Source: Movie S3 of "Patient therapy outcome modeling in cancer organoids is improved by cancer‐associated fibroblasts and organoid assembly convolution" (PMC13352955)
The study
The authors grow organoids from patients' pancreatic, colon and gastric tumours, test drugs on them with and without cancer-associated fibroblasts, and develop a live-imaging test, the Organoid Convolution Assay, to compare organoid behaviour with clinical data.

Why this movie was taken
It is the colon cancer example of the assay. Organoids were enzymatically dissociated to single cells, plated on a layer of basement membrane extract and covered with medium containing 10% of it. No drug or fibroblasts are mentioned for this movie; the donor is not given. Single panel, bright-field, from Z-stacks, no fluorescent marker. Coloured lines are computed movement paths (ImageJ TrackMate), different colours for different tracks; they are already drawn in the first frame. Magenta outlines are probably the software's detected objects; segmentation is imperfect. The assay records the first 24 h; 95 frames would mean about 15 min apart (inferred). No clock; scale bar length not stated.

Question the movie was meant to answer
How do the position, size, number and spacing of cells and multicellular objects behave over the first day after plating?

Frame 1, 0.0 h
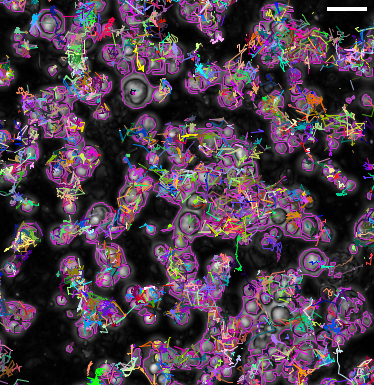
These are colon cancer epithelial cells that have lost their tissue architecture and must now rebuild it. In an intact organoid, such cells are typically held together by E-cadherin junctions and anchored through integrins to laminin and collagen IV in the surrounding matrix. Enzymatic dissociation breaks those contacts, and cortical actomyosin tension then rounds each cell up. On a basement membrane bed under dilute matrix, cells can crawl, spread, adhere to neighbours, divide or die. The assay asks which of these dominates on the first day: whether multicellular bodies arise by cells meeting and merging, or by individual cells proliferating in place. In 24 h, division alone could probably add only about one doubling.

At the start, most cells are still round and individually distinguishable, but they are not evenly dispersed. Many already touch in chains and irregular patches separated by open matrix, probably through settling, early adhesion or incomplete dissociation. The patches lack a shared smooth contour, so compaction has not visibly begun. A few much larger spheres stand among them, possibly surviving organoid fragments or swollen cells; bright-field alone cannot decide. The tracks are already drawn, so they say nothing yet about movement at this moment, and the outlines often enclose several touching cells as one object.

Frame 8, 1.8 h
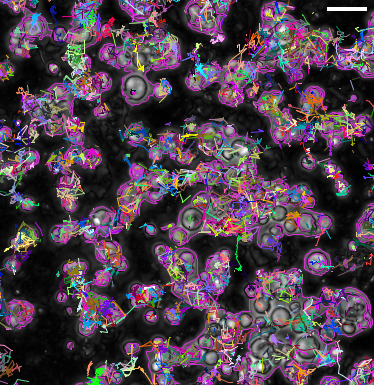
The cells are already motile and are regrouping locally: contacts form and break within the first two hours, too soon for proliferation to explain much of it. In the upper left, a large sphere shifts toward a small group of cells and ends up touching it. Nearby, a ring-like patch opens as a lower cell leaves it and joins the column below, while other thin bridges between patches part.

Several groups, including one near the lower right, now have rounder, smoother borders, suggesting that compaction has begun in places. Probably new cadherin contacts and actomyosin tension draw neighbours inward, pulling weak links apart; matrix crawling or settling could also contribute. Two isolated large spheres hardly move, so general drift is an unlikely explanation. Most patches keep their positions, and I see no clear division.

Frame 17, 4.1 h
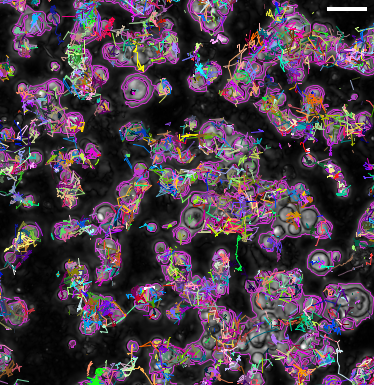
The cells are now sorting into separate, more cohesive bodies: contacts within a group shorten and tighten while the links between groups give way. Left of centre, the cell bridging an upper patch to the row below is drawn up into the patch by about 2.6 h, and the bridge parts. Below the centre-left chain, a loose line of cells becomes one smooth, curved column while its link to the group above thins. This coupling of smoothing with breakage supports the compaction reading, probably through maturing cadherin junctions under actomyosin tension.

In the crowded lower-right patch, one large sphere, about twice as wide as a single cell, collapses abruptly. It is round and smooth-rimmed until 2.8 h, loses its rim by 3.1 h and leaves a bright crescent. A sphere beside it stays sharp, so loss of focus is unlikely. It behaves like a fluid-filled cyst that ruptures or leaks, although a swollen, dying cell could look the same.

Recruitment is also local: a small cell comes to lie against the isolated sphere at lower right. The large sphere near the top looks less sharply rimmed while it abuts the patch above, so swelling is not established. I see no clear division.

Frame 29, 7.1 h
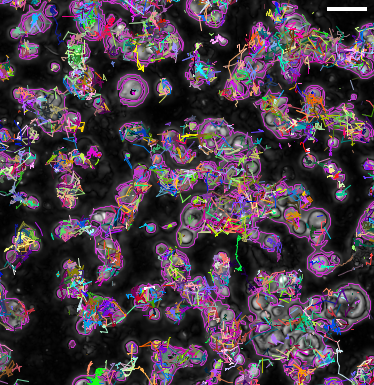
The cells keep consolidating, but fusion and separation now run side by side. In the crowded lower-right patch, the collapsed sphere rounds up again: its crescent closes, and by 5.4 h a smooth rim of nearly the former size surrounds a bright ring with a darker centre. Collapse followed by re-formation of a hollow-looking body suggests a cyst refilling with fluid. Organoids from pancreas and bile-duct cancer are known to inflate, collapse suddenly and expand again (PMC7903752). The body at the right edge also shows a smooth outer contour around a curved inner one, which may be a lumen, but bright-field cannot prove either. The patch's connection to the column on its left thins.

Above it, large spheres shift outward and a cleft opens beside the dense central mass, leaving a thinner arm. Local adhesion and cortical tension probably outcompete weak links, perhaps with matrix traction.

Not every contact lasts: at upper left, the large sphere and the compacted small group it had met part between about 4.6 and 6.1 h. At right, a round cell leaves the edge of its patch within half an hour, between 5.1 and 5.6 h. Early adhesion is therefore reversible, probably until junctions mature. The isolated sphere near the top shows no further broadening. I see no clear division.

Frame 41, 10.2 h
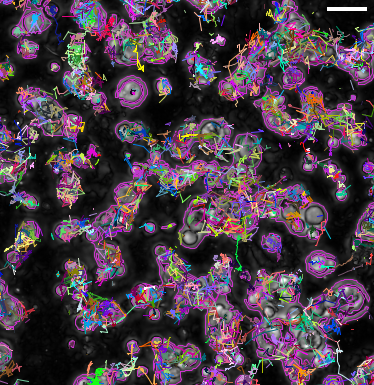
The cells continue to condense, and weak bridges between bodies now fail one after another. The sphere right of centre loses its thin link to the arm above early in the interval, and its small neighbour presses closer without yet losing its own outline. A small group below the central mass breaks off next and becomes nearly round. A further body breaks from the upper-right patch between 8.2 and 8.7 h and at once touches the U-shaped group below, though this contact has weakened by 10.2 h. Rounding after release fits surface tension generated by cortical actomyosin and cell adhesion, although matrix traction may help break the links.

Fusion continues where contacts are broad: below centre, a short column joins the group on its left. In the upper part of the central mass, a large sphere takes in a small one beside it and becomes an oval with a double contour, as an epithelial shell around a cavity might look. At the left of the mass, the large spheres press inward and the upper one deforms, so it appears pliable.

In the crowded lower-right patch, the re-formed sphere keeps its rim while its neighbours change position. The isolated sphere near the top stays put and hardly changes size, so growth contributes little there. I see no clear division.

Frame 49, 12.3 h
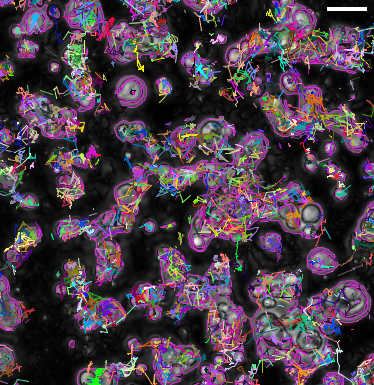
The cells now retract whole multicellular arms into larger bodies, so consolidation works over several cell lengths. The clearest case is the upper-right patch: its arm, reaching down and left for most of the interval, swings up between about 11.0 and 12.0 h. Its tip travels roughly two to three cell widths, ends smooth and rounded, and leaves small pieces behind. Such a fast recoil suggests that the arm was under tension and its hold on the matrix or on neighbouring cells gave way. Actomyosin contraction carried through cell junctions is the probable cause, although active crawling could also contribute.

The rounded body that had separated from this patch again presses against the U-shaped group below, so its contacts come and go. At the left of the central mass, the large spheres are drawn further in and lose their separate outlines, while the lower one stays distinct at the edge. The sphere at lower right takes in its small neighbour and becomes one rounder body.

Above the central mass, the oval keeps its double contour, and in the crowded lower-right patch the re-formed sphere persists beside a second large, smooth-rimmed one. Such walls could enclose fluid, though this is unconfirmed. The isolated sphere near the top stays still, which argues against drift. I see no clear division.

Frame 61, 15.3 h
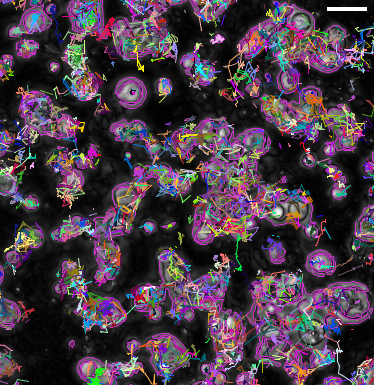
The cells now draw each body thicker, with fusion and rupture again occurring together, so the field does not simply reduce to fewer objects. At the right end of the central mass, the arm shortens mostly within the last hour: its outer large sphere moves inward by about one cell width while keeping its round outline, and a small cell stays behind. This quicker pull fits the tension reading, probably from actomyosin acting through junctions. Along this arm, two touching rounded objects give way to one bright sphere between about 14.6 and 14.8 h. They may have fused, but overlap, rounding or a dying cell cannot be told apart.

The lobes above the central mass close their gap and join it, while the long bridge to its left breaks and shortens back. The bottom-centre group compacts into a smooth oval. The patch near the top of the field also draws together, and a ringed, rounded compartment becomes visible inside it, probably an early lumen or an enclosed cell group.

At upper right, the body that touched the U-shaped group has parted from it and joins the patch above by about 14.8 h, so that first contact was reversible. The U's notch partly fills. In the crowded lower-right patch, the re-formed sphere stays smooth-walled. I see no clear division.

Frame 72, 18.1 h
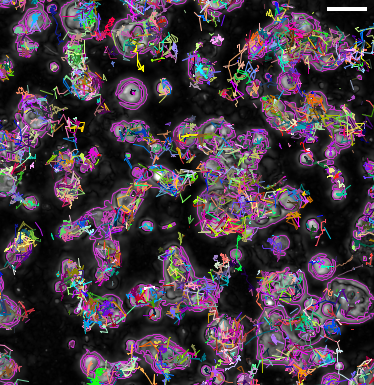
The bodies keep consolidating, but single cells can still leave them and move on their own. A round cell emerges from the lower edge of the central mass early in the interval, detaches at about 17 h, then advances almost one cell width into open matrix by 18.1 h. Its advance while neighbouring objects stay put suggests active crawling, probably on integrin contacts with the matrix, rather than recoil of a snapped link; extrusion could have started it.

Elsewhere cohesion wins. The formerly distinct lower sphere of the central mass is drawn in, flattening that edge. At upper left, a side arm retracts into its patch between about 16 and 17 h. The column below centre rounds up as its bridge thins to a thread, again like release of tension. The smooth bottom-centre oval stretches out to a small neighbour on its left, so shapes remain changeable.

Internal structure now becomes clearer. The patch near the top tightens into a smooth-walled ball around a rounded compartment, and the body at the right edge encloses several round objects. These look like developing lumens, but enclosed cells or trapped fragments would look similar. The bright sphere in the central mass's arm dims without visible expulsion or two daughters. I see no clear division.

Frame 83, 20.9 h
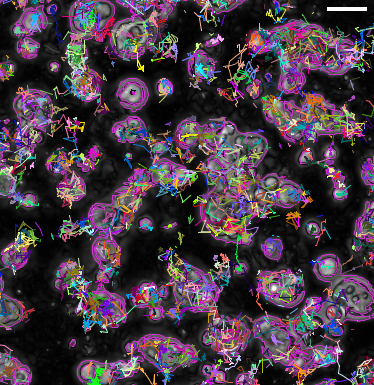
The bodies keep pulling in their remaining arms while some take on a hollow-looking structure. The column of the below-centre group shortens gradually from about 19 h into a compact wedge, and the left arm of the long chain is drawn into its neighbour. The gradual pull suggests sustained contraction or collective crawling, rather than the earlier fast recoil.

In the crowded lower-right patch, the re-formed sphere collapses again between about 18.1 and 18.9 h and leaves a dim disc, while the spheres beside it stay sharp. A second collapse fits a cyst that fills and ruptures, though death of its wall cells is possible. The ball near the top, in contrast, keeps a thick bright wall around one round compartment, which may be a stable lumen.

Above the collapsed sphere, the upper body separates from those below and rounds up. A bright spot at its lower edge ends up near its middle, so its cells probably rearrange or the body turns. The isolated sphere meets the large body beside it. At upper right, the neck joining the small body to the patch thickens.

In the central mass's right arm, the large sphere's outline blurs until about 19.1 h and is sharp again by 19.7 h, so a lost outline does not prove fusion. The escaped cell pauses, moves between about 19.4 and 19.9 h, then pauses again, fitting intermittent crawling. I see no clear division.

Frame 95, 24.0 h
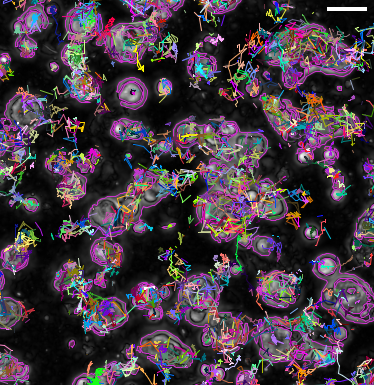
The cells end the first day still consolidating by contraction. The upper end of the long chain left of centre barely moves until about 23.0 h, then recoils by about one cell width within half an hour, and the chain comes to meet a nearby single cell. Its spheres pack side by side but keep separate smooth rims. This late recoil again suggests stored actomyosin tension released as an attachment fails. The central mass's right arm instead shortens gradually from about 22 h, its large sphere also staying distinct, so being drawn in need not mean fusion.

The wedge below centre rounds up, and the upper-right patch absorbs most of its joined body, so that contact has held. A small cell leaves the lower edge of the central mass at about 22 h and meets the oval below, which moves toward it, probably by crawling. The first escaped cell stays almost still.

The ball near the top now has a clearly darker core inside its bright wall. In mouse pancreatic cancer organoids, cavities open by fluid intake or by death of central cells (PMC11269295); this movie cannot tell which applies. The bright spot in the rounded lower-right body fades without visible expulsion. I see no clear division. Bodies here arise mainly as a connected network breaks into islands that contract and locally merge, though hidden divisions cannot be excluded.

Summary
Dissociated colon cancer cells rebuild multicellular bodies by adhering, contracting and crawling on the basement membrane bed. At 0 h, round cells lie in irregular, largely connected patches and chains, with large spheres among them. By 1.8 h, local contacts are forming and breaking. From 4.1 to 10.2 h, groups tighten and smooth while thin bridges fail, so the network splits into islands. Early contacts are reversible, as when the sphere and group at upper left part by 7.1 h. From 12.3 h, whole arms are drawn into larger bodies, some quickly (12.3, 24.0 h, more modestly 15.3 h), others over hours (20.9, 24.0 h). Meanwhile some bodies develop smooth walls around rounded inner compartments (10.2, 18.1, 24.0 h), and one sphere collapses, re-forms and collapses again (4.1, 7.1, 20.9 h). The likely mechanism is actomyosin tension transmitted through cadherin junctions and resisted by integrin attachment, with fluid filling cavities, but no molecule or fluid marker is visible. I saw no clear division.

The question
The movie answers this partly. Most bodies reorganise near where they began, and the isolated sphere near the top barely moves. The area covered by cells falls by about a fifth to a quarter over the day, while bodies become thicker and rounder and gaps widen. The number of separate bodies does not fall: it rises by very roughly a quarter in the first ten hours as the largest connected network breaks up severalfold, then stays about level as fusion offsets rupture and escape. Consolidation here therefore means contraction into islands with local merging, rather than collapse into a few large ones. Drawn tracks, halos and overlapping cells make counts approximate, and hidden division or death remains possible.

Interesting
1. Some arms recoil suddenly after hours of little change (12.3, 24.0 h). The cells may store tension until an adhesion fails. I am fairly confident of the recoil, less of its cause. Laser-cutting arms, inhibiting myosin with blebbistatin and imaging matrix-embedded beads would test it.

2. One cell leaves the central mass and moves intermittently (18.1–20.9 h), then nearly stops by 24.0 h. It may have lost cadherin adhesion or adopted a migratory state, or been extruded. I am confident of its exit, but not of its state. Live E-cadherin and viability reporters, with integrin blockade, would separate these.

3. A large sphere at lower right collapses at about 3 h, regains a smooth rim by 5.4 h and collapses again between about 18.1 and 18.9 h, while the ball near the top keeps its inner compartment. Pancreas and bile-duct-cancer organoids show similar inflation and sudden collapse (PMC7903752), so these may be fluid-filled cysts, some leaking and some stable. I am confident of the collapses, moderately of the re-formation, and unsure that fluid is the cause. Membrane labels, a fluorescent dextran, a viability dye and blocking ion transport would test it.

